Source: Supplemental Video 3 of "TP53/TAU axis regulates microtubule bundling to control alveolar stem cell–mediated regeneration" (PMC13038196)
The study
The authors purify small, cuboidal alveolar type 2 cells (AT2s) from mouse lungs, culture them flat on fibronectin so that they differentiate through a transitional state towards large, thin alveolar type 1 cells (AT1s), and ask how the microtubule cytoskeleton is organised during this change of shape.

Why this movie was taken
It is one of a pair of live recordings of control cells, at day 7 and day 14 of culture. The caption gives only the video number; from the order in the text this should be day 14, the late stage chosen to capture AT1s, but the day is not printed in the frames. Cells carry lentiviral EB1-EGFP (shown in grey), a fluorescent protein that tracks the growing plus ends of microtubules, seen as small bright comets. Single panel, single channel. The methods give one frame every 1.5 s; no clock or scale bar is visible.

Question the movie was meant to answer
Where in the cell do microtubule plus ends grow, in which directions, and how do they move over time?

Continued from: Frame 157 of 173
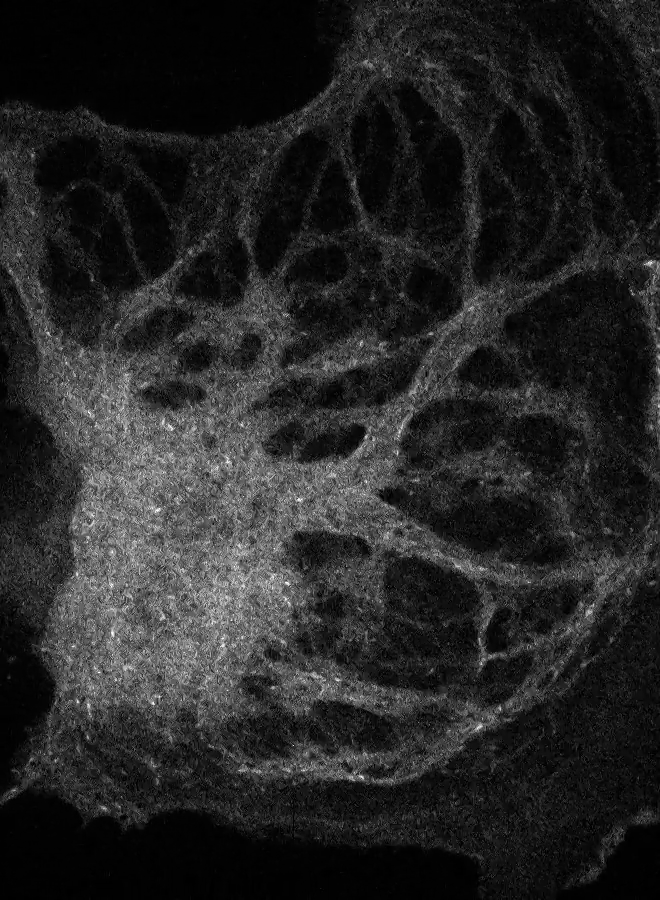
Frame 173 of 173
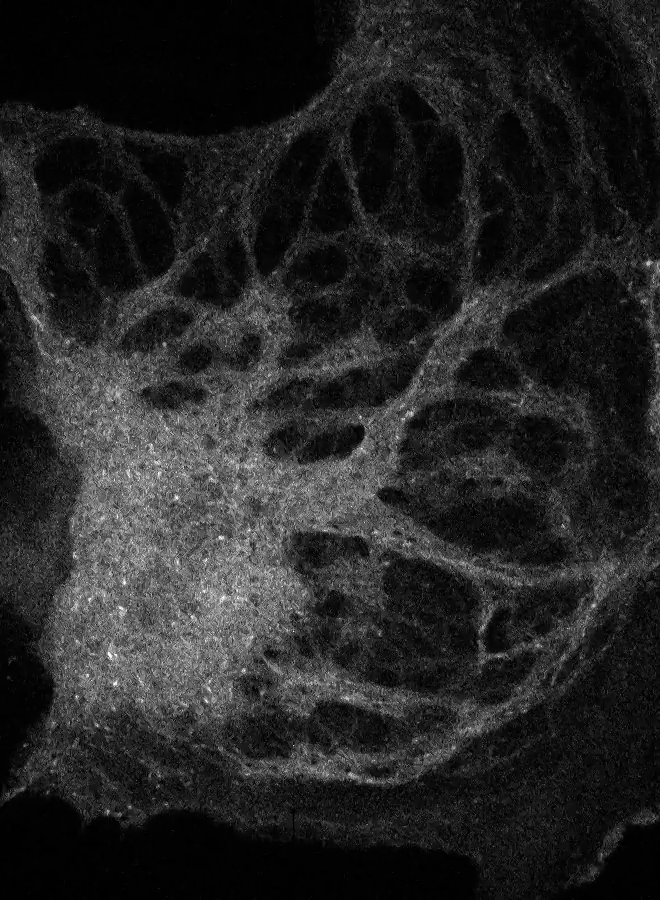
Microtubule growth is still renewing in the cell body, and a narrow site low on the free side stands out in these last 24 s or so. A row of EB1 signals is bright there from about frame 160 to frame 164. Bright spots recur near the same line, most clearly at frames 168 to 169 and 172 to 173, so several plus ends probably reuse one track; repeated regrowth of one microtubule is also possible.

The neck shows aligned streaks at frame 160, then mostly haze. Beside it, EB1 streaks recur between frames 162 and 170 along the thin cytoplasm bordering an oval, again fitting confined or guided growth.

The outer strands and rim stay dimmer than before and show clearly fewer bright comets, while the body does not dim. Growth may have declined in the thin cytoplasm, but a focus shift toward the body would look the same. It could also explain why the tip of a dark area at the fork looks rounder and more separate by frame 173.

Over the whole movie, plus ends grow in body, strands and rim within a durable architecture. Those in the body drift outward on average, those in the margin below it mostly run to the free edge, and the strands and rim carry ends both ways.

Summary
This spread epithelial cell renews its microtubules quickly inside an architecture that changes slowly. EB1-EGFP marks growing plus ends, seen as comets in the cell body, the branching strands and the rim bundles throughout the roughly 258 s recording. Comets that can be followed run for about 16 s (median), the longest for 45 s or more, while the main strands and bundles persist.

Comets in the body drift outward on average; strands and rim carry them both ways. Growth also recurs at local sites. Along the body's edge facing the dark areas, comets gathered from about 80 to 100 s. The neck leading to the thick strand carried comets from the start, with lulls at about 156–167 s and 240–250 s. Streaks repeated on the same lines suggest that successive ends follow existing microtubules or are confined by narrow cytoplasm, although regrowth of one microtubule is possible. From about 215 s the outer strands and rim dim by about a fifth and show fewer bright comets, while the body brightens slightly. A focus shift explains this best; bleaching alone does not. AT1 identity was not shown.

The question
The movie answers most of it. Plus ends grow in the body, strands and rim (frames 1, 39 and 88). Direction depends on place. In the body, comets diverge from its middle: with the centre set from one half of the movie, about three quarters of the body showed outward drift in the other half. This is a bias, since about 60% of individual bright runs go outward. In the thin margin below the body, 72 runs advance toward the free edge and 25 away. Along seven traced routes in the strands, neck and rim, 90 runs lead one way and 103 the other, so these bundles hold microtubules of mixed polarity. The companion recording, presumably day 7, shows outward growth from around the nucleus almost everywhere. The mixed strands here may reflect the late stage, but these are single cells. In mouse epidermis, radial growth in basal cells likewise gives way to growth in all directions on differentiation (PMC5605193). Speed in micrometres cannot be given without a scale.

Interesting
1. Strands and rim carry ends both ways although the body's growth is biased outward. Growth may start locally in the strands, or microtubules may turn back at the rim. Confidence is high for two-way movement, low for the cause. Image minus-end markers such as CAMSAP with EB1, and follow regrowth after nocodazole washout.

2. Thin dividers between dark ovals beside the neck fade steadily, one reaching nearly the darkness of the ovals themselves by the end. Much of the fading precedes the late focus shift, so I am fairly sure the dividers thin or retract, less sure whether vacuoles merge. Volume imaging with membrane and cytosolic markers would distinguish thin cytoplasm, vacuoles and true gaps.

3. The neck's lulls and the gathering beside the dark areas look like bursts, but comet numbers there vary no more than independent comets would. They may be chance. A longer recording held in focus, tested against random growth, would settle this.

